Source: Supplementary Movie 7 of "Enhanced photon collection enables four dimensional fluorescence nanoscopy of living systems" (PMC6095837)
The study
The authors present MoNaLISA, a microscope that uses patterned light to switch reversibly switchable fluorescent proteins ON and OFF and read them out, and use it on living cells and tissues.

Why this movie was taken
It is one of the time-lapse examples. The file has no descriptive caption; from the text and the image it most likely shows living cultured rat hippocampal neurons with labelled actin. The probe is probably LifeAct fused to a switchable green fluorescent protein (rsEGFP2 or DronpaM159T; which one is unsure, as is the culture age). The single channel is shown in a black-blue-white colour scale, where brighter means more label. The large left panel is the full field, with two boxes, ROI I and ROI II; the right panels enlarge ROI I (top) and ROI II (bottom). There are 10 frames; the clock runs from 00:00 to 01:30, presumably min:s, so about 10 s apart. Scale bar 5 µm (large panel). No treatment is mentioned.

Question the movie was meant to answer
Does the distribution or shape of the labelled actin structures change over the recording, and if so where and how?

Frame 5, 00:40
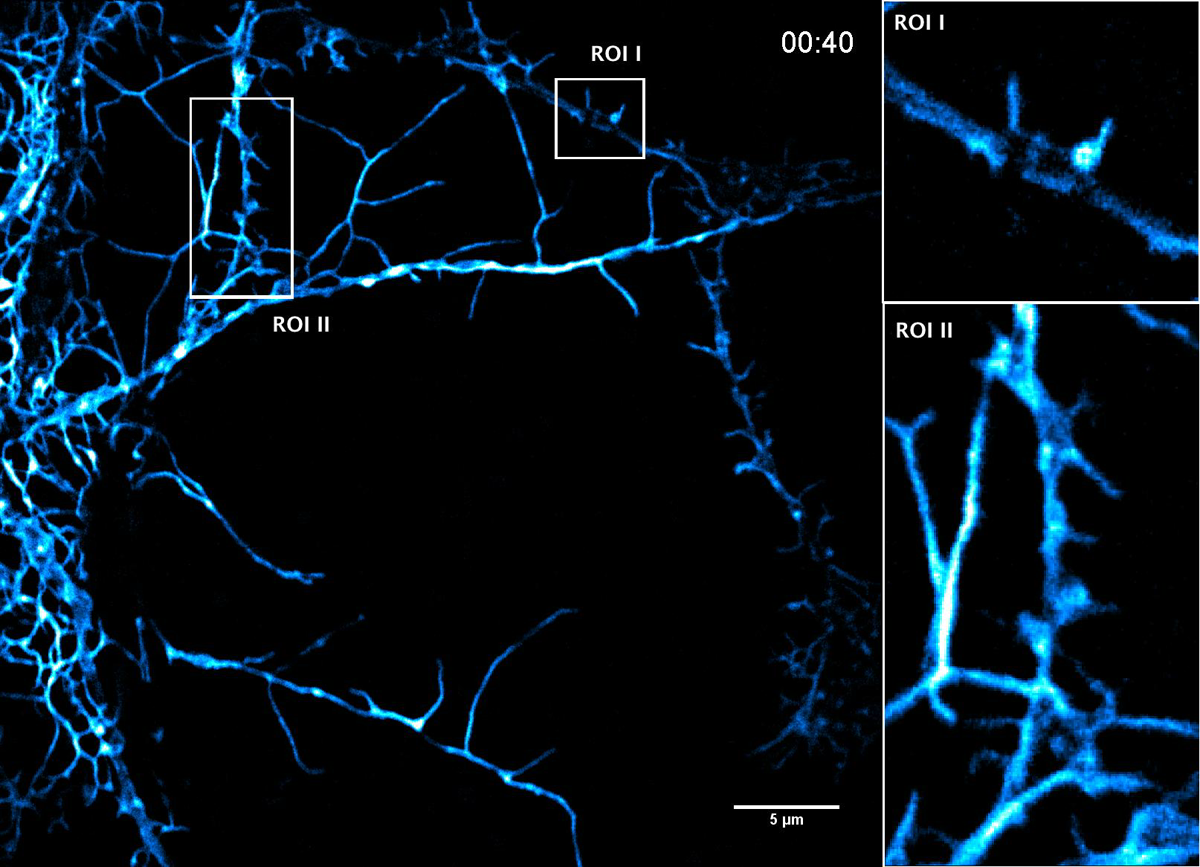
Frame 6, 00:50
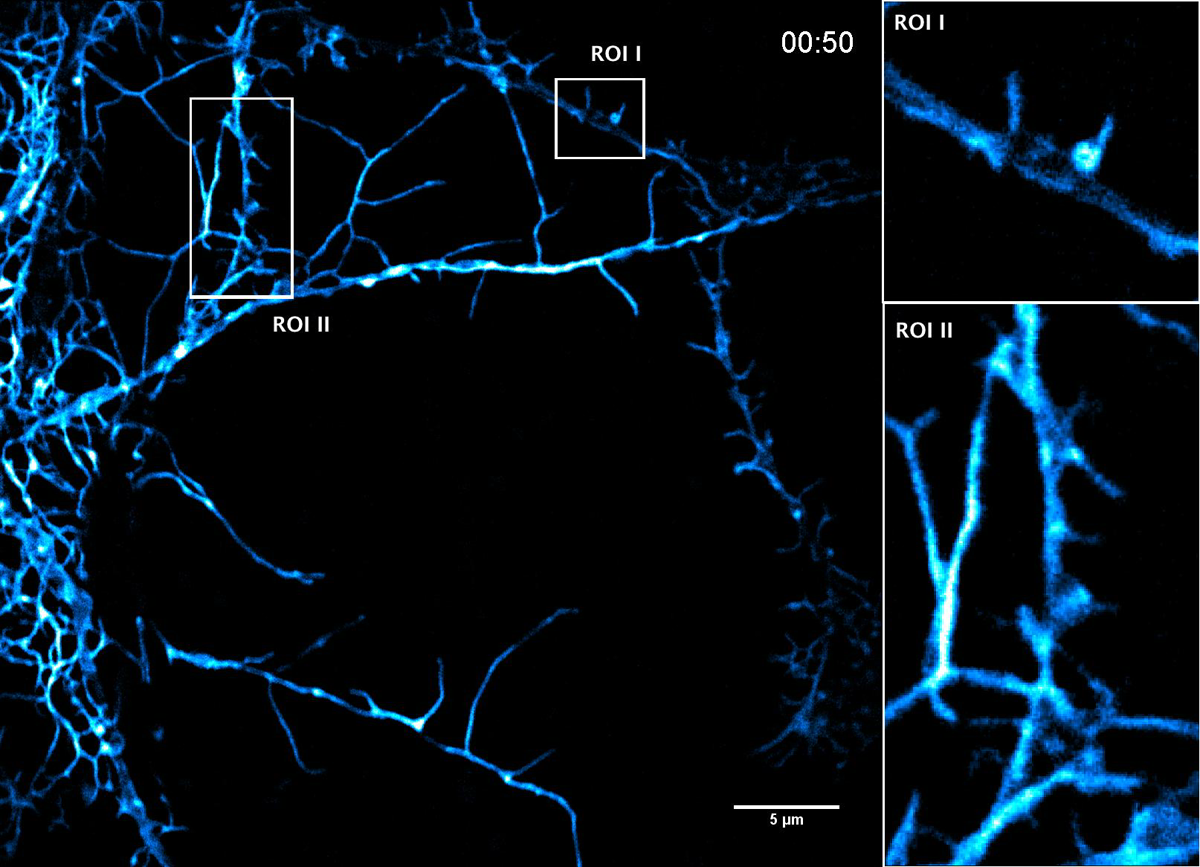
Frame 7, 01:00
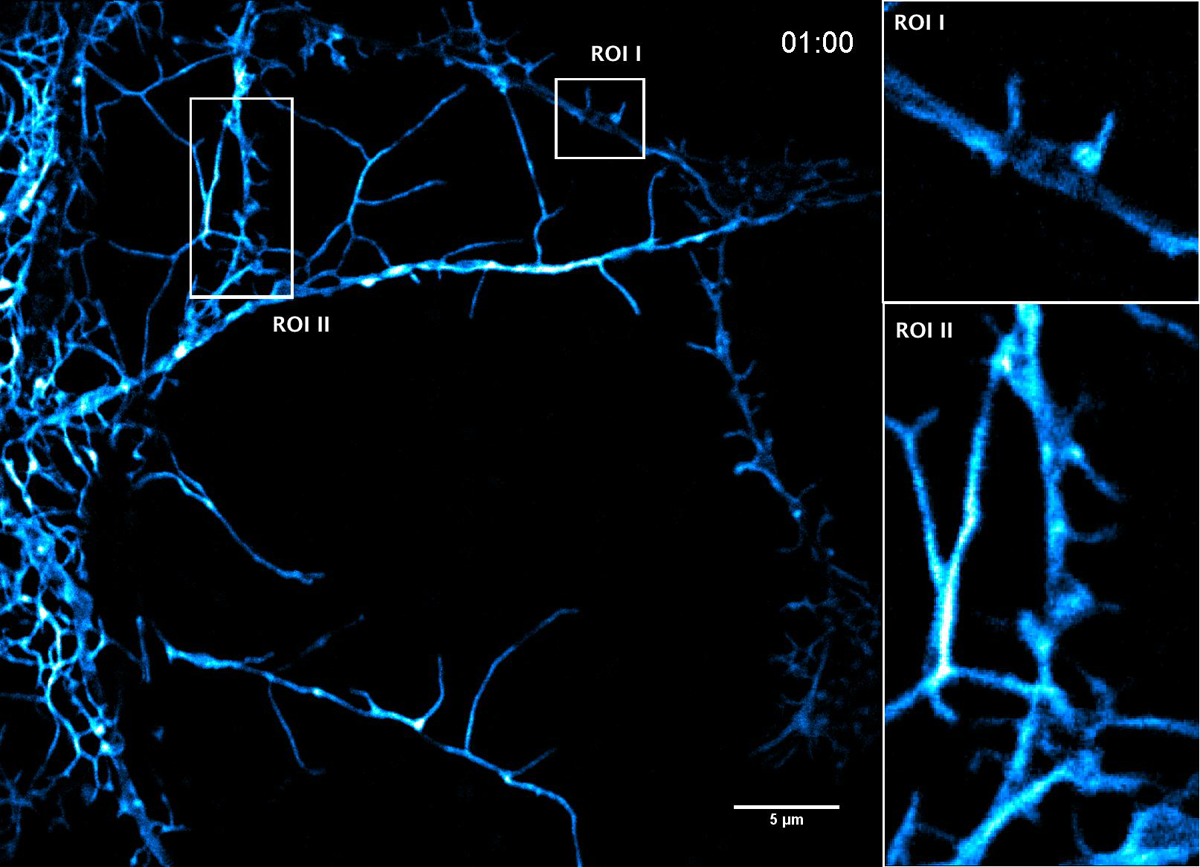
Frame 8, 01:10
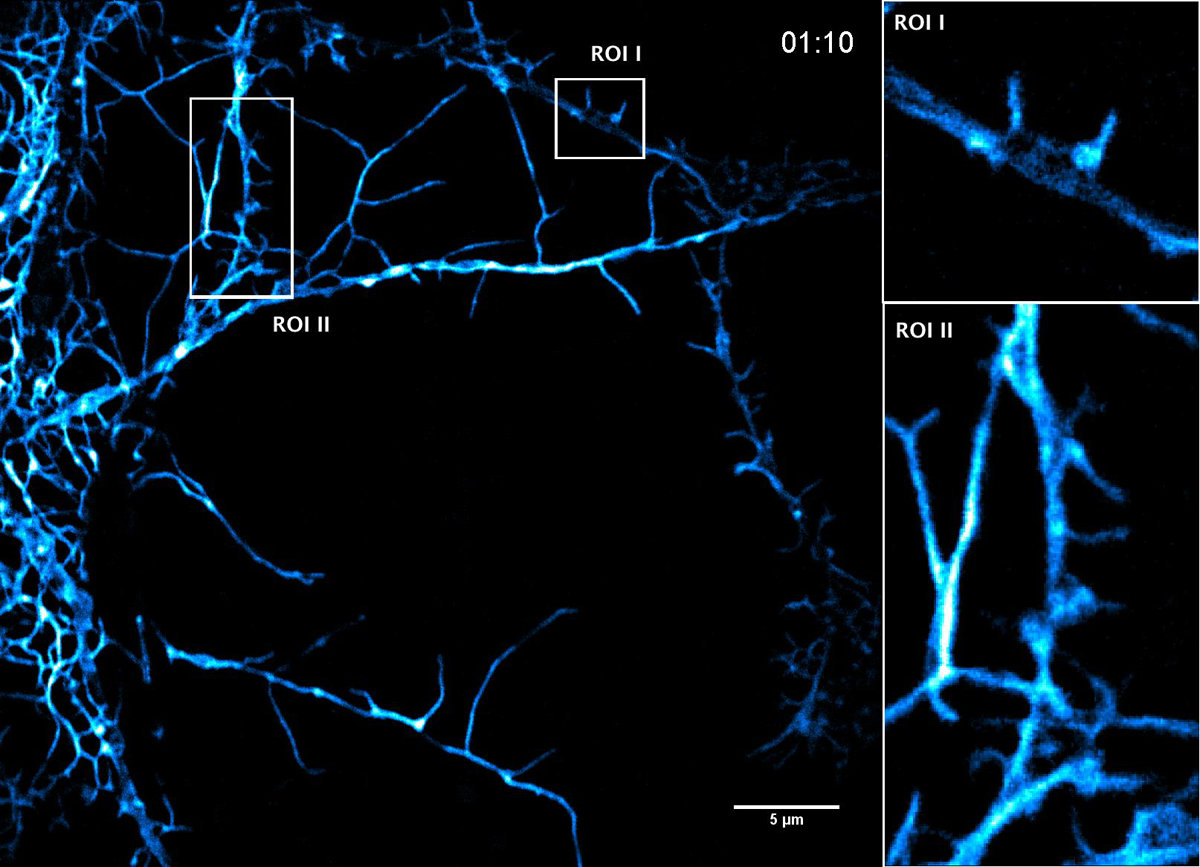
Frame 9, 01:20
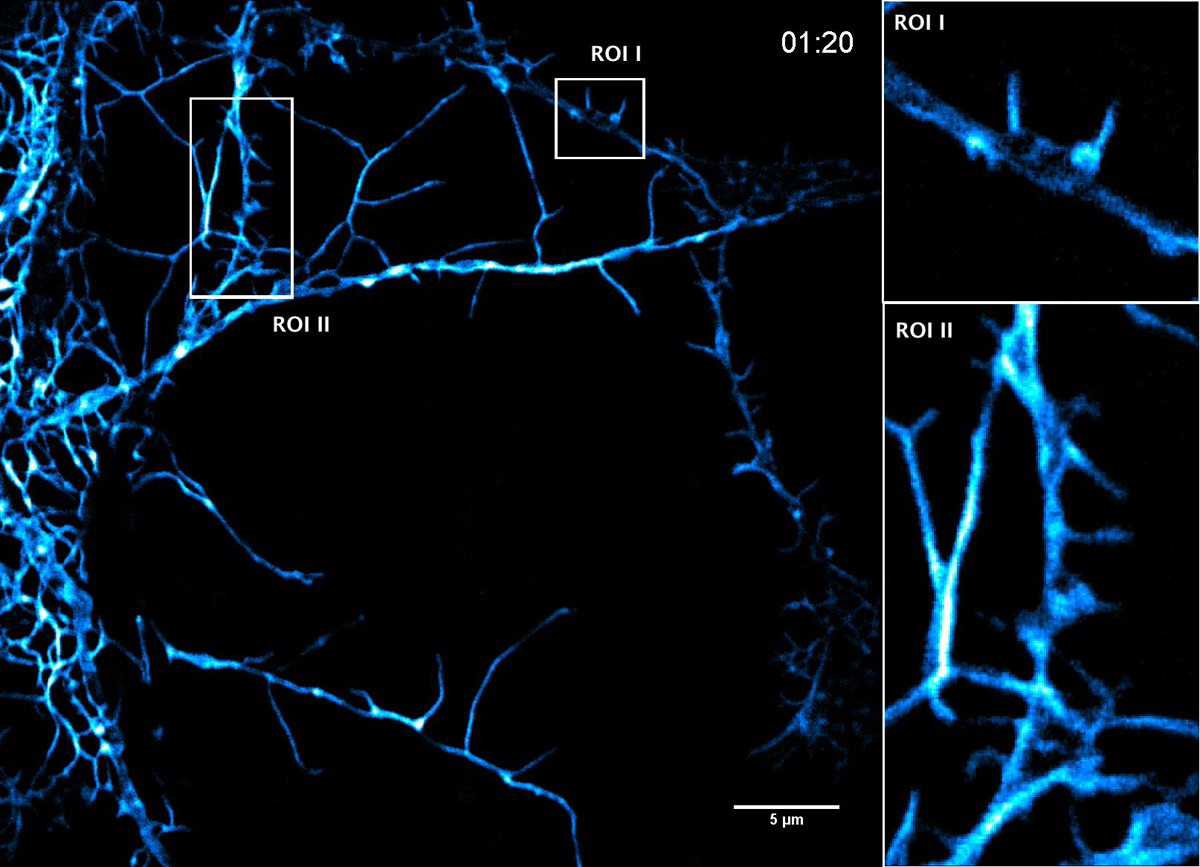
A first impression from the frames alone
A spine-like swelling hollows from its inner side into an actin-poor gap bordered by a thin arm and a dense base. Seen: the swelling starts as a filled, bright body. From 00:40 its shaft-side part dims over successive frames, and at 01:30 a dark gap lies between a thin upper arm and a dense base, while the outer part stays bright. Established: branched actin in spine heads turns over within tens of seconds to minutes. Inference: localised clearing with persistent edges differs from whole-head shrinkage. It could reflect an organelle or microtubule entering, contractile reorganisation into a ring, or the body lifting off the focal plane. The steady course stands out because most other shape changes here reverse.

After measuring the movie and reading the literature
Actin patch shifts, leaving a rimmed dark pocket
In one small swelling on a young nerve-cell branch, the dense actin drew back from one corner by a few tenths of a micrometre within about half a minute, and a thin actin strand then appeared near the swelling's outer border, leaving a dark pocket between them by the last frame.

What cannot be tested comes first. The recording has one label, one plane and display-scaled intensity, so whether the dark pocket lies inside the cell, and what drives it, are open. It is one event.

The clearing itself is real. A broad triangular swelling on the comb-bearing neurite in ROI II is filled with labelled actin for three frames. From 00:30 its upper shaft-side corner empties, 415 to 112 by 00:50 and 43 at 01:30, while a stable neurite varies by 2.3% and the field barely moves. The dense edge retreats on 4 of 4 measured rays by 256 to 390 nm. The base and lower flank brighten, from 324 to 430 and 143 to 330.

Several measurements go against the tidy story. The lower inner side fills rather than hollows. Swelling signal without the shaft falls 12%, with a dip of 18%, so redistribution is incomplete. The thin arm is not a persistent edge: on 3 of 4 rays it has almost no contrast in frames 5-6 and is clear on all four only in frame 10. My earlier impression of a fixed outline was a windowing effect; the faint border draws in by about 75-115 nm and then moves out again. Complete enclosure with near-background interior is seen only at 01:30.

The best reading is therefore ordinary actin turnover and redistribution in a protrusion base, with a strand re-forming near the border. Its main rival is a thin filopodium or filament closing over an indentation, which the weak rim in frames 5-6 makes more credible. Residual signal in the area speaks against that but does not exclude it. An organelle, microtubule or contractile ring has no support here and is untested.

The enclosed gap was found in 1 of 7 hand-chosen swellings or nodes in ROI II. A filopodium base on the same neurite splits partly but fails that test. Movie 6, the only other neuronal actin movie opened, is too coarsely sampled.

The paper shows ROI I of this recording in Fig. 4e as actin redistribution at filopodia, and a cup-shaped spine in Fig. 4d, but not this swelling; the supplementary legends read do not describe it. Live PALM already reported actin-free holes of about 340 nm in spine heads, with size changing over time (PMC3022016). What is left is one opening seen in 10 s steps in a young neuron: a new example of a known kind, of modest interest.

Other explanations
1. A new thin filopodium or filament closes an indentation, so the gap lies outside the cell (~22%, raised after). For: the outline draws in ~75-115 nm and the rim is nearly absent in frames 5-6 then appears. Against: residual signal of ~100 fills most of the area in frames 5-9. Needs a membrane label.
2. Height or focus change of the upper corner (~8%). For: single plane; axial FWHM 316 nm in another sample. Against: the base brightens and static structures are flat. Needs a z-stack.
3. Organelle, vesicle or microtubule displacing actin (~4%). For: gap of ~200-300 nm. Against: clearing is a retreat from the upper edge, not a growing internal hole. Untested, no co-label.
4. Contractile actomyosin ring (~1%). Against: base much brighter than arm, rim not continuous in time. Untested.
5. Noise, bleaching or reconstruction artefact (<1%): ~90% ordered loss against CV 2.3%.

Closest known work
Nearest: PMC3022016 (opened by passages): live PALM of spine actin; heads often enclose an actin-free 'hole'; holes and cups 340±85 nm live (N=81), size varying over 12 min (temporal SD 71 nm, N=7), thought to be a depression seen from above. Same: actin-poor gaps of similar size in spine-like heads that change with time. Different: mature neurons (DIV 27 example), 50 s per image; the passages read do not show stepwise opening. Left as new: one opening followed at 10 s steps in an 8 DIV neuron, by one-sided retreat then appearance of a rim.
PMC4381785 (opened by passages): actin patches precede dendritic filopodia; myosin-driven inward membrane deformation within them. Different: no such gap in the passages read.
PMC6669925 (opened by passages): high-turnover actin patches at spine bases, free of microtubules, mature shafts.
PMC5603588 (opened by passages): live STED of spine actin over 1 h; no holes in the passages read.
PMC2771285 (abstract opening only): F-actin movement within spines.

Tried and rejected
Drift, bleaching and global focus change rejected.
My own 'unchanged envelope' rejected: a windowing effect; ray measurements show the border moves in and back.
'Persistent edges' rejected for frames 5-6.
'Steady decline is unique' rejected: other ROI II sites, near (1059,752), (998,836) and (983,403), also fall below 0.2 of start near-monotonically.
Partial split at the top filopodium base as a second instance: not kept; it fails the enclosed-gap test.
Whole-movie hole count: no clear rise (69 to 72), dominated by spaces between neurites, not informative.
Template match inset-to-main (r=0.60) sampled the wrong spot; values discarded, remeasured.

